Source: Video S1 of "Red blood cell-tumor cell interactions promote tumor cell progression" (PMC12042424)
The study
The authors co-culture human breast and lung cancer cell lines with red blood cells (RBCs) isolated from healthy donors or from patients with localized or metastatic cancer, and compare the tumor cells' shape, behavior and molecular profile.

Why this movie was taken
It is live imaging of H1975 human non-small cell lung cancer cells mixed with RBCs (about 1,000,000 RBCs to 3,000 tumor cells) in an ultra-low attachment plate, at 37 °C and 5% CO2. The paper has two such videos, one with RBCs from a healthy donor and one with RBCs from a patient with metastatic lung cancer; this file carries no label, and is probably the patient one, but that is unsure. Single panel, greyscale transmitted light, no fluorescent marker, 20x objective. Images were taken every 5 min; the assay is described as 22 h. The file has 91 frames, so the time per movie frame is unsure. No clock or scale bar is seen in the frames checked.

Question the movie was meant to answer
How do the tumor cells look and behave over time when kept with these RBCs on a low-attachment surface?

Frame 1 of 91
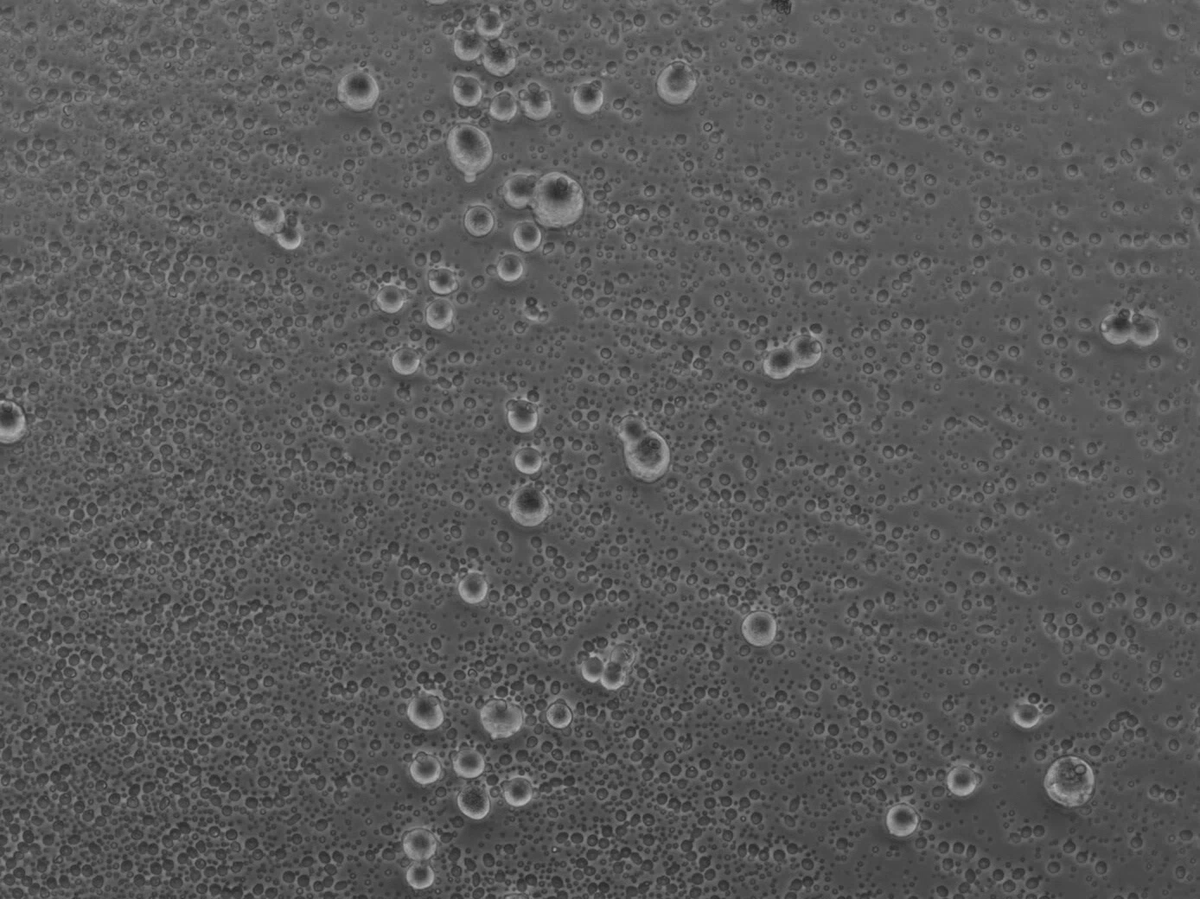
H1975 lung cancer cells, an epithelial line that normally anchors through integrins and spreads on plastic, have been placed on a surface that gives them almost nothing to grip. Without that traction, cortical actomyosin tension should pull each cell into a ball, and the large, smooth, refractile spheres here fit that state; none is flattened or extends a lamellipodium. Most sit singly, while a few form pairs or a triplet, which could be early cadherin-based contacts, incompletely separated cells or recent divisions; one frame cannot tell. The spheres differ in size, and one large cell has a coarse, vacuole-like interior, perhaps a stressed or polyploid cell.

Around them lie the far more numerous red cells, small discs without nuclei, settled as a loose layer that is denser on one side. Still smaller dots between them may be platelets, fragments or shrunken red cells. Several tumor cells carry small round bumps at their edges, either touching red cells or membrane blebs.

Anchorage loss normally threatens epithelial cells with anoikis, and clustering can protect them. The experiment asks whether red cell company alters tumor cell shape, adhesion or behavior. At this starting point contact exists, but no response can yet be judged.

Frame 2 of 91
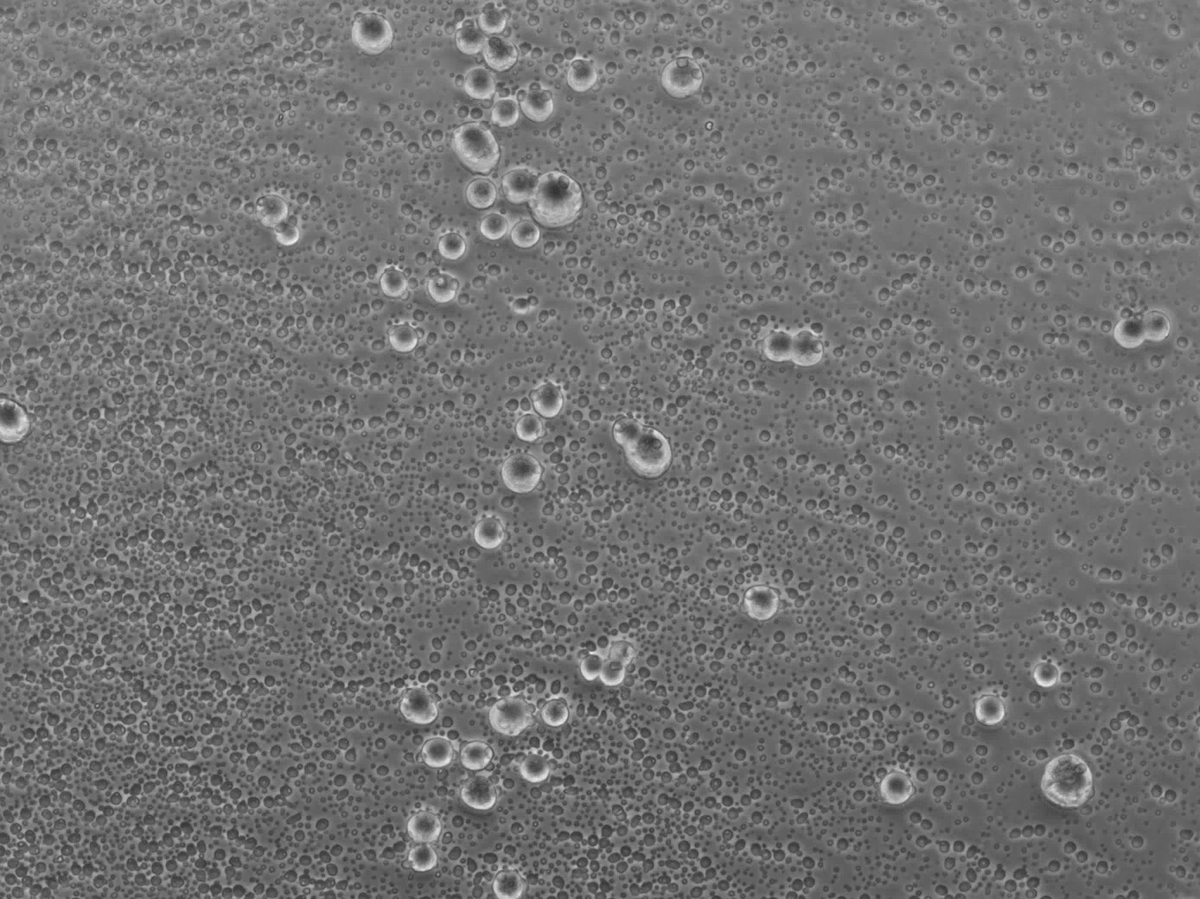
The tumor cells are still unanchored, and most of the small single spheres have shifted the same way, typically by about a cell diameter or more. Because separate cells share one direction and none has polarized or sent out a lamellipodium, this is probably passive rolling or drift, driven by fluid flow or a slight tilt, rather than migration. The triplet, the vacuolated giant cell and the largest spheres barely moved, perhaps because they are heavier or cling weakly to the plate.

The drift alters who touches whom: some singles now sit closer together, but no new cluster has compacted. Existing pairs persist while their axes turn, so their partners are joined firmly enough to move as a unit, though the type of bond is unknown. One isolated cell that was smooth-edged now carries several rim bumps, either red cells gathered in passing or fresh blebs. One triplet member remains pale and irregular, possibly damaged. No tumor cell has spread.

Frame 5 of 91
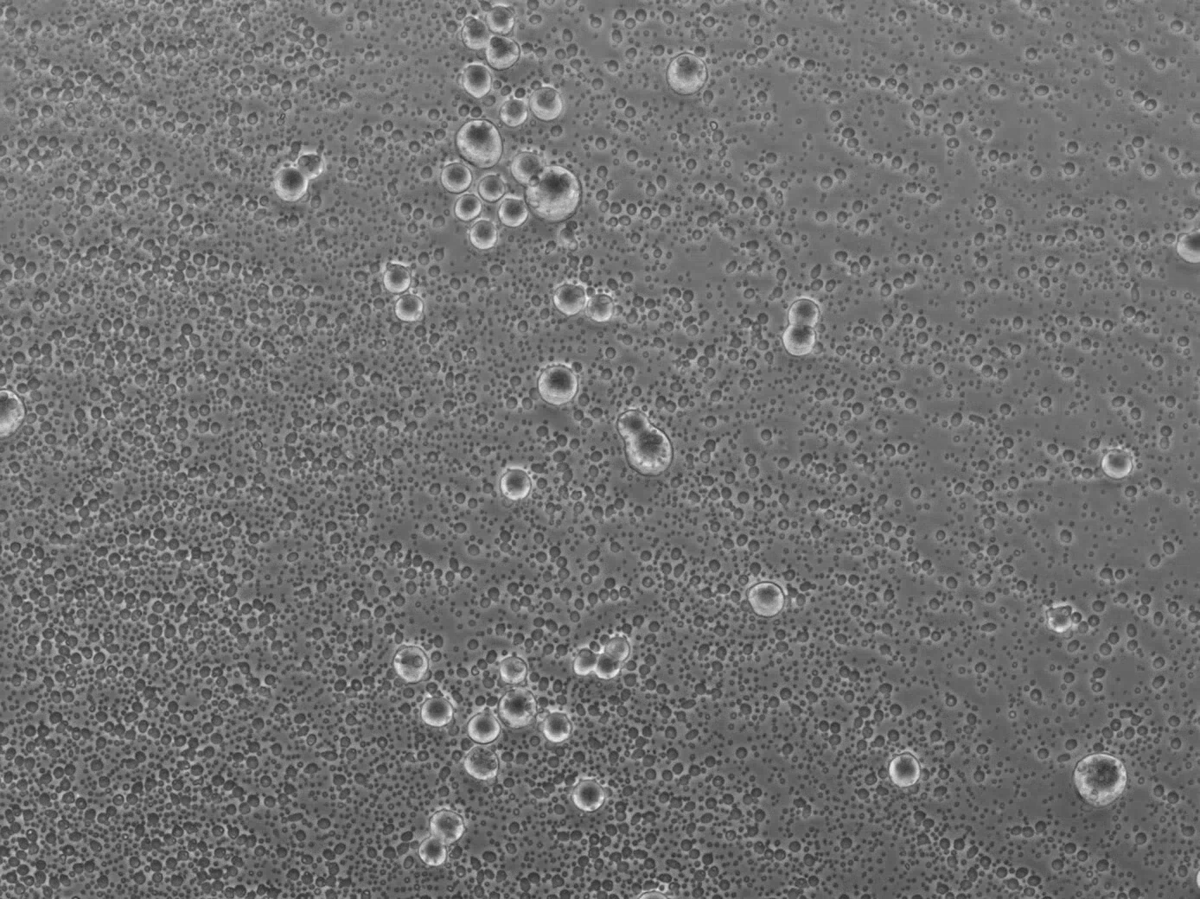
The unanchored tumor cells are gathering into loose groups, probably because passive drift carries mobile cells against slower ones. Beside the stationary large cell, small spheres collect into a rosette, while the group in the denser red cell layer first lines up as a chain and then bunches. Their outlines stay round and separate, so they have not built the broad, tightened junctions of a compacted spheroid.

Contact does not guarantee adhesion: two singles in the sparse region touch briefly, then part, and one of that pair is probably the small cell that now looks ragged and bumpy, from blebbing or attached red cells. Established pairs instead hold together while turning, some in opposite senses, as local shear could produce. The broad-necked doublet neither separates nor rounds up, so it could be a firmly adherent pair or an incomplete division.

The small dots between the red cells are becoming much more numerous, as expected if light particles sink after the heavier red cells; at about a third of a red cell's width, roughly 3 µm, they have the size of platelets. Focus also settles over these first frames and may add to the rise. No tumor cell spreads.

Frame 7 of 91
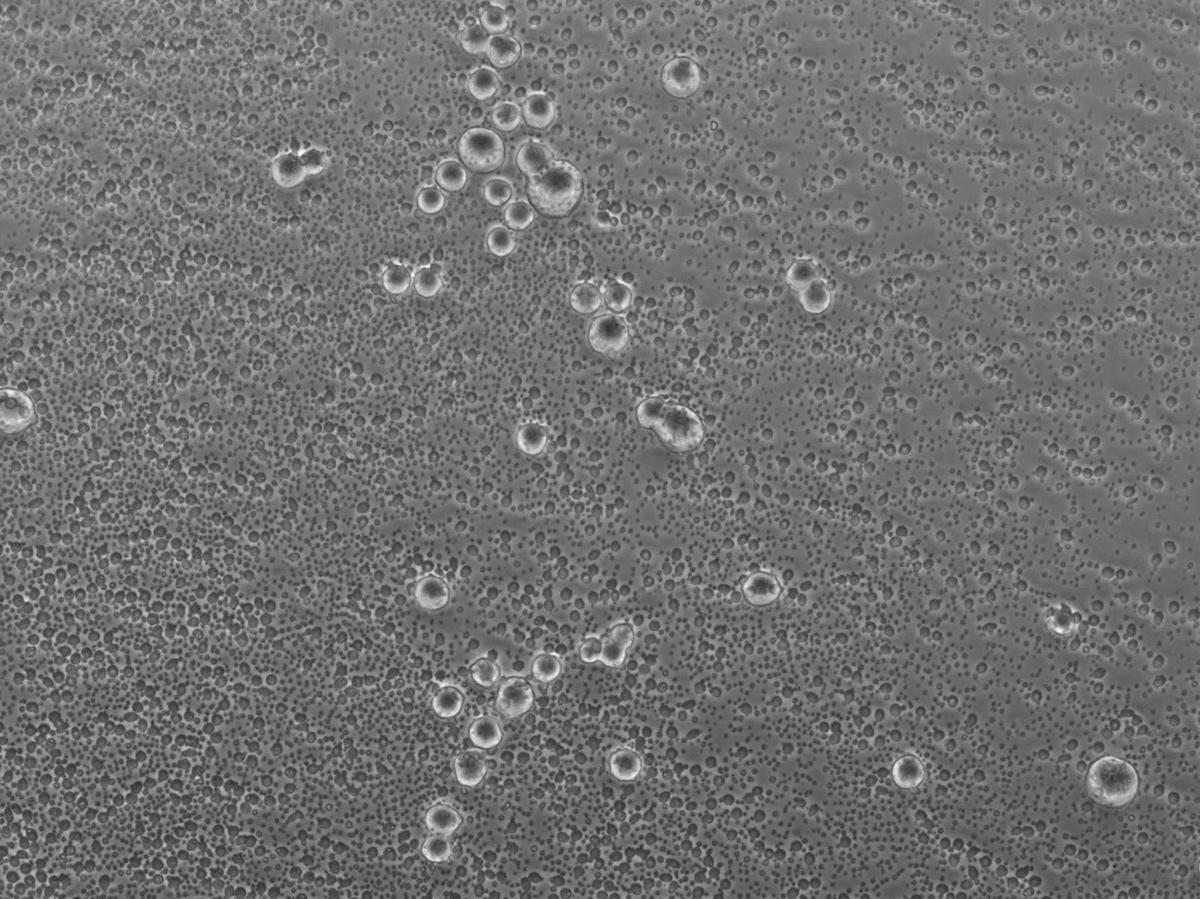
Loose tumor cell gatherings are proving reversible, so contact alone has not yet made most of these cells stick. The rosette beside the giant cell opens into separate arms. In the denser red cell layer, one member leaves the group, while the rest re-form a chain that briefly bridges to the triplet and then parts from it. A larger single sphere meanwhile closes on a pair and makes a new trio, whose durability is untested. The triplet differs: its two larger members now look less separate, possibly early compaction, though reorientation or overlap could look the same.

The broad-necked doublet drifts and turns back and forth as one unit, keeping its wide junction. Displaced singles carry bumps mainly on their forward rims, and one briefly leaves a cleared patch behind it. This favors red cells being pushed ahead or collected over blebbing, without proving adhesion. The small ragged cell stays almost in place, possibly damaged. No cell spreads or crawls.

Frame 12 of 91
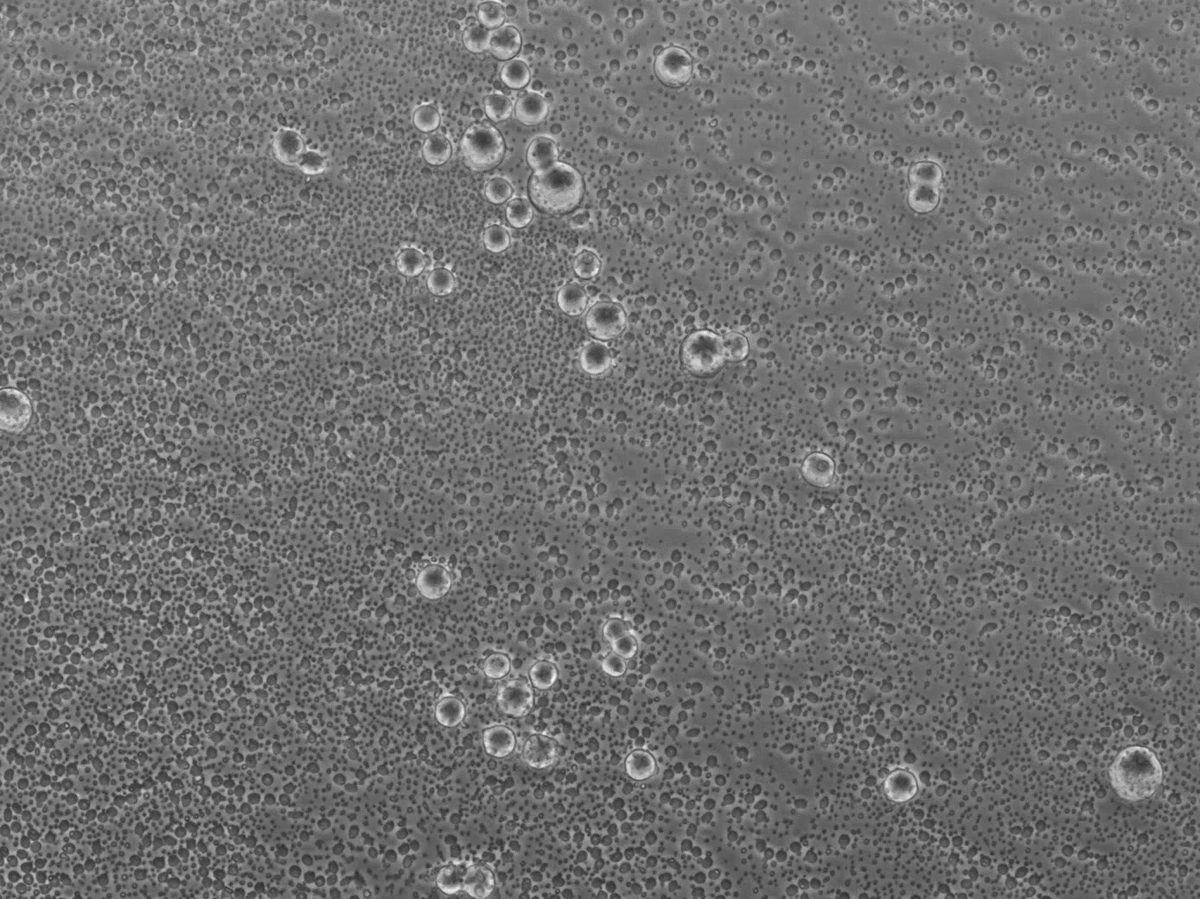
The tumor cells are still being rearranged by passive drift, and some contacts now last longer without spreading or compaction. The new trio opens briefly, closes again, then gains a fourth cell as a neighboring single drifts in, making a short chain of still-round cells. Repeated re-contact like this could let cadherins or other adhesion molecules engage, but this movie cannot show the bond.

The sparse-region pair travels several cell diameters and rotates intact, so its bond withstands the drift. The broad-necked doublet also tumbles as a unit, but its elongated larger part now looks spherical and its neck narrower. That may be rounding at a weakening junction, or an end-on view. It gives no clear evidence of division.

The triplet now shows three distinct round members, so its apparent early compaction was probably orientation or overlap. The small ragged cell, earlier nearly stationary, drifts outward and is then lost from view; whether it left, lifted out of focus or lysed is unresolved.

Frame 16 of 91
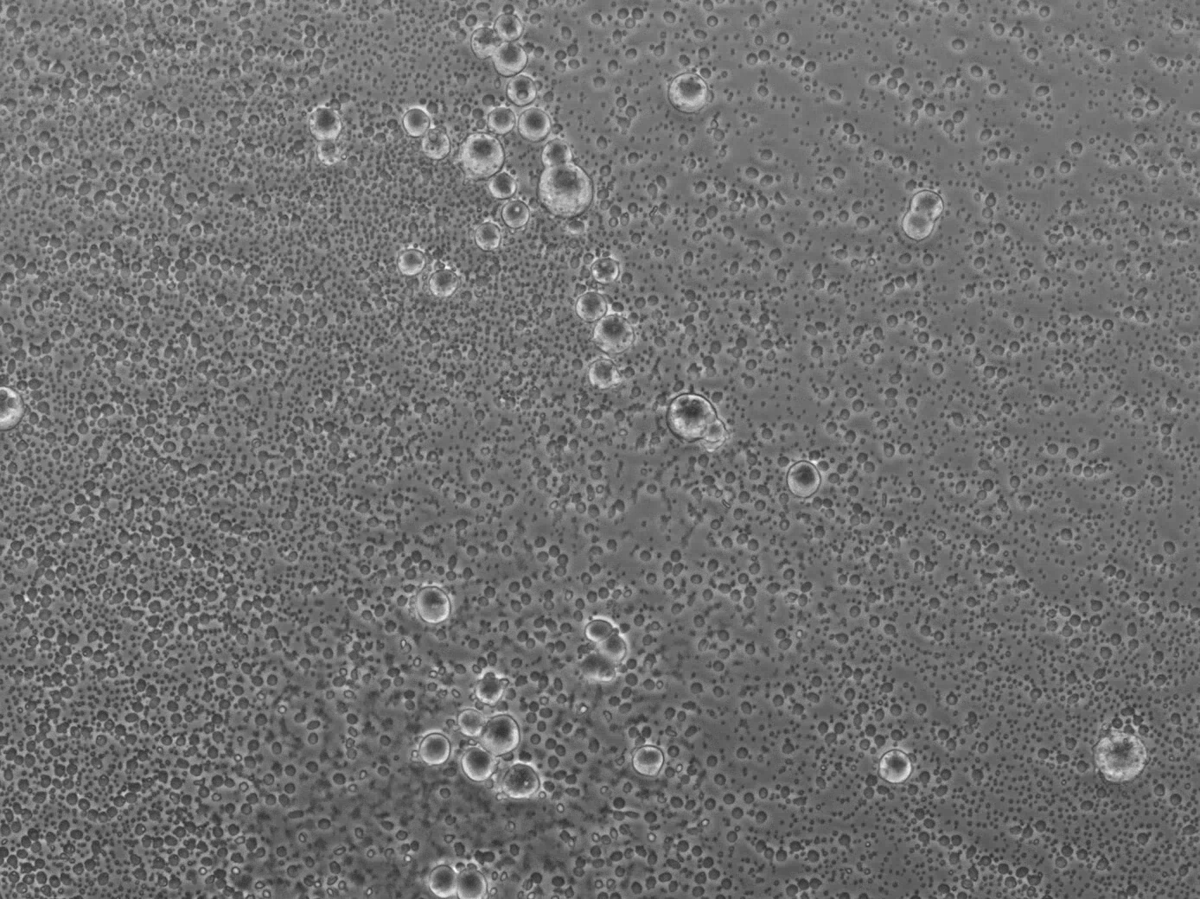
A change of state begins in the layer around the tumor cells. Near the lower edge, from about frame 13, the small dots between the red cells lose their sharp outlines and flatten into a mottled carpet, and the carpet has now grown past the lower group. Dots of about 3 µm that flatten together are probably platelets being activated and spreading, perhaps with fibrin forming among them. They carry no marker and far outnumber the red cells, so other small particles are not excluded. In other work, tissue factor on tumor cells starts thrombin formation, which activates platelets and makes fibrin (PMC8085416); nothing here reports that trigger. Red cells in the carpet turn narrow or bright-centered and largely stop shifting, as if tilted and caught.

The tumor cells respond quickly. The triplet's lowest member loses its bright rim and flattens into a pale patch, the first spreading seen. Two small singles of the lower group pass each other above the larger cell and one tucks in beside it, making a tight, crooked row of cells that are still round.

Ahead of the carpet, the doublet turns and shifts as a joined pair, its smaller partner now pale and lumpy from blebbing or overlying red cells. The upper rosette largely keeps its arrangement, and pairs rotate intact.

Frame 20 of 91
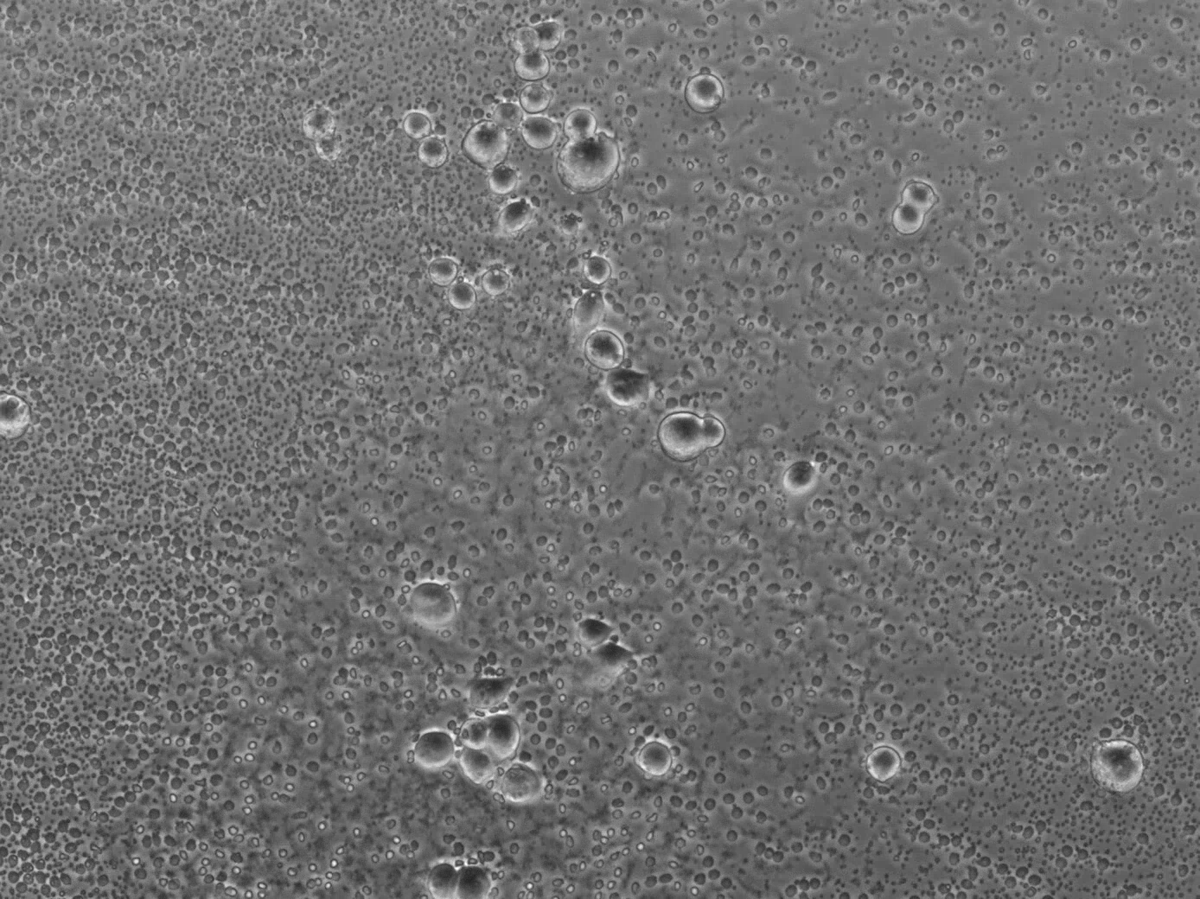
The tumor cells begin to spread in turn as the carpet, probably of activated platelets, advances over them. It grows from the lower group into the central chain: the dots flatten, red cells turn narrow or bright-centered, and red cell movement dies down. Behind its edge, the top cell of the lower group turns into a dark, straight-edged patch, the triplet's members draw out corners, and the chain's small member beside a large sphere loses its bright rim. One single below the rosette is starting to flatten too. Cells the carpet has not reached remain spheres that still drift. This order suggests that the carpet offers the grip that the low-attachment plate denies, through platelet adhesion proteins or fibrin; the movie shows the sequence, not the molecules. Tilt or focus alone would not explain the lasting loss of the bright rims.

The chain tightens and its end cell moves nearer the doublet, mostly early in the interval. The doublet's smaller partner is smooth and clearly outlined again, so its lumpy look was probably orientation or overlying red cells, not injury.

Higher up, a single leaves the group beneath a large cell and joins a pair, making a V-shaped trio that persists and stays round. The giant cell moves off with its attached neighbor, leaving the small bumpy cell behind.

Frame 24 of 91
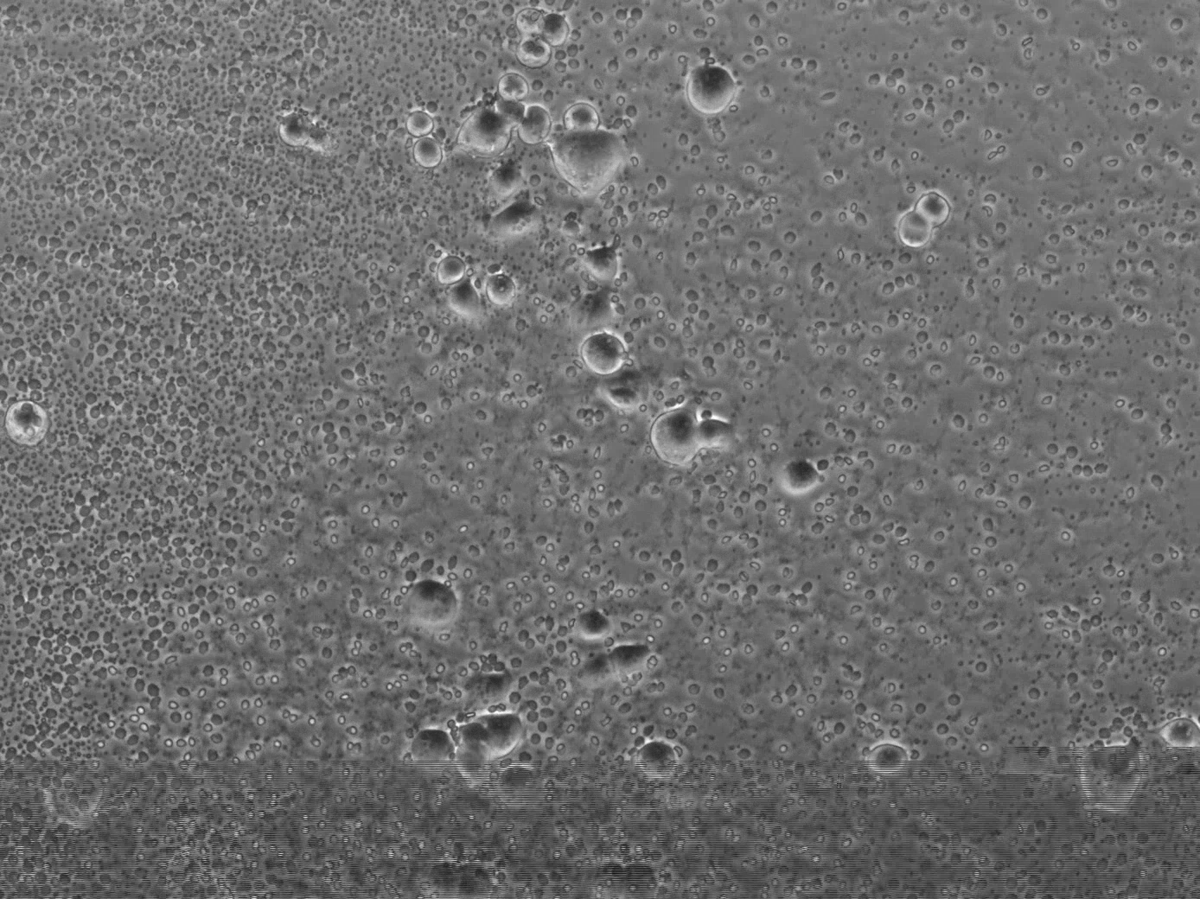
The carpet has now swept through the upper groups and across the sparse side, and spreading follows it there. The dots around the rosette and the sparse-edge cell are flattened by now, while far into the dense red cell layer they remain separate and the carpet hardly advances. Red cell patterns inside it persist from frame to frame, which fits a gel or an adherent layer better than sustained flow, although no fibrin strands are visible.

Tumor cells change one after another from bright spheres to broad, dim bodies. Two cells below the rosette flatten, chain members become tapered or patch-like, and the large cell at the sparse edge tapers first. The giant cell does so abruptly later, turning into a broad wedge while its small attached neighbor stays round. Because their bright rims are lost and the cells cover more area, I read this as attachment; pull from the layer may help shape them.

Attachment is uneven. The sparse-side pair and most of the V-shaped trio remain round, and the trio tightens. The topmost group separates from the cell below it. In the lower group outlines overlap without proving compaction; mixed image rows at the bottom hide some members. The doublet's smaller partner flattens outward while its larger partner keeps a round outline.

